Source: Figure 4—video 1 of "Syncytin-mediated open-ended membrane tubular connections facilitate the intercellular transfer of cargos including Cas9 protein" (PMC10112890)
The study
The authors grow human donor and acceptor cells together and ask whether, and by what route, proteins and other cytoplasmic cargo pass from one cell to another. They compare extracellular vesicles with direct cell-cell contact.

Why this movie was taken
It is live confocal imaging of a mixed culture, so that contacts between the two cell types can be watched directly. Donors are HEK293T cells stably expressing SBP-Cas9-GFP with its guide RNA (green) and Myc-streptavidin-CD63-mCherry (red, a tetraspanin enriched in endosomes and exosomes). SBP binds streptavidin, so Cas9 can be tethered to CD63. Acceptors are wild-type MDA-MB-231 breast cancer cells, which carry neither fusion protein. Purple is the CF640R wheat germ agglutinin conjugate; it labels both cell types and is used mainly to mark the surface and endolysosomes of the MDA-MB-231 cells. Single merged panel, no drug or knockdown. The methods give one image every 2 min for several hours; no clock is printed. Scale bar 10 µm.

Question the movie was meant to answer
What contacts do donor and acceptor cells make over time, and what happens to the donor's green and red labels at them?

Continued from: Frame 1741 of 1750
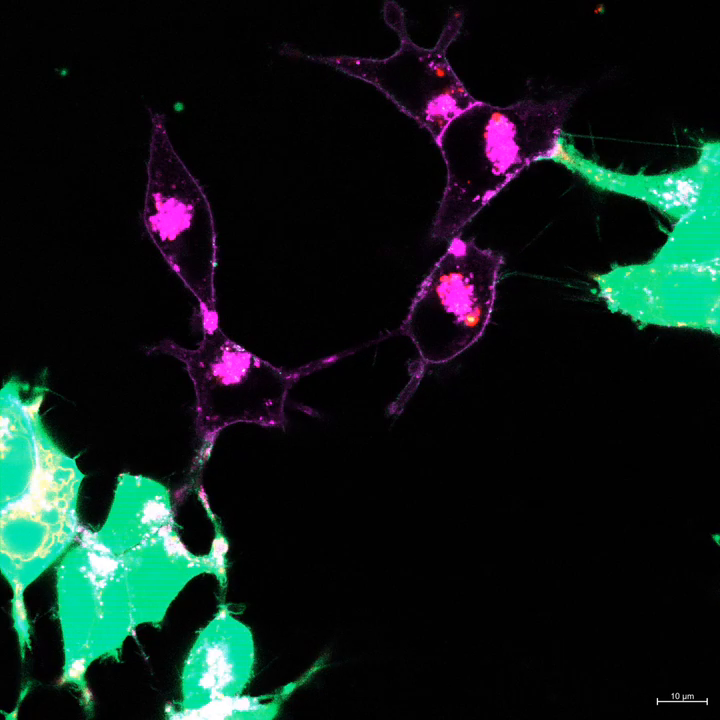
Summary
HEK293T donors reach MDA-MB-231 acceptors through thick processes, broad fronts and thin strands, while acceptors hold donor cargo in compartments. Times are frame numbers. The file holds 175 different images, each repeated ten times, so at 2 min per image it covers about 5.8 h and 30 frames are 6 min.

At frame 1 a donor process, roughly 25 µm long and carrying Cas9-GFP and CD63-mCherry, already touches the middle acceptor, and acceptors already contain CD63-mCherry puncta. By frame 441 the lowest acceptor has a WGA-rich bridge to its donor; a 4 µm Cas9-GFP-filled fragment docked at its edge disappears near frame 310, by uptake or loss. From 673 to 1093 contacts hold through focus changes, while captured bodies move back and forth, probably on microtubules, and the middle acceptor's compartments tubulate. Around 1313 the donor body advances and its process becomes a cone, followed by a probable Cas9-GFP foot (about 1435–1465). By 1673 donor and middle acceptor have separated to about 17 µm, leaving fine strands, and Cas9-GFP-filled swellings on the prongs have shifted back toward the donor. At 1741 lower and upper contacts strengthen, and a captured body still has a Cas9-GFP core. Acceptor cytosol and nuclei stay dark.

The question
The movie answers this partly. It clearly shows durable but changing contacts: a thick process (1, 441, 893), short bridges and fronts (441, 893, 1413), and retraction strands or branched links (1673, 1741). Both labels enter the processes, and CD63-mCherry gathers at their tips. CD63-mCherry, sometimes with Cas9-GFP, also lies in acceptor compartments (1, 441, 893, 1741), but no body could be followed across a contact, so contact delivery and vesicle uptake are not separated. No diffuse Cas9-GFP was detected in acceptors, even on the far side of the cell touched by the Cas9-GFP foot (1445). That argues against large, sustained cytosolic mixing, but single planes and this display cannot exclude small or brief transfer, or show whether tips are open. Companion movies of the same paper support this caution: acceptors look similarly dark beside connections its captions call close-ended and, in the open-ended tomogram, show no obvious Cas9-GFP filling either, so a dark cytosol does not tell the two apart by eye.

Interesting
1. The donor at the lower-left edge holds CD63-mCherry with Cas9-GFP in looping, net-like membranes, partly around the nucleus (441, 893, 1741). CD63 may be retained in reorganised ER: langerin with a self-pairing cytosolic YFP tag is held in stacked smooth ER (PMC3618057), and tetravalent streptavidin might zip membranes similarly. Swollen endosomes are possible. The pattern is clear, its identity uncertain. Test with ER and LAMP1 markers, electron microscopy, and biotin to release SBP.

2. The middle acceptor's body, about 2.5–3.5 µm across, has a CD63-mCherry rim and a Cas9-GFP core from the start to 1741. The core disappears and returns many times and, late in the movie, is brightest when the body looks smallest and sharpest, so focus rather than degradation explains most of the flicker. It is far larger than one exosome, so it may be an engulfed donor fragment or many vesicles merged; its beaded tubule (1075) shows it is an active compartment. I am moderately sure. Test with correlative electron microscopy, a pH sensor, and uptake inhibitors.

3. CD63-mCherry puncta become scarce in the acceptor without visible donor contact (1 versus 1741): the area of distinct CD63-mCherry signal falls about eightfold. It falls at least as much in the lowest, contacted acceptor, and about twofold in the middle acceptor and the upper pair. Degradation may outpace supply, but WGA brightens in some of the same compartments and can mask mCherry in this merged display, and focus or bleaching could contribute. Confidence is low. Test with separate channels, z-stacks, protease inhibitors, and acceptors moved away from donors.

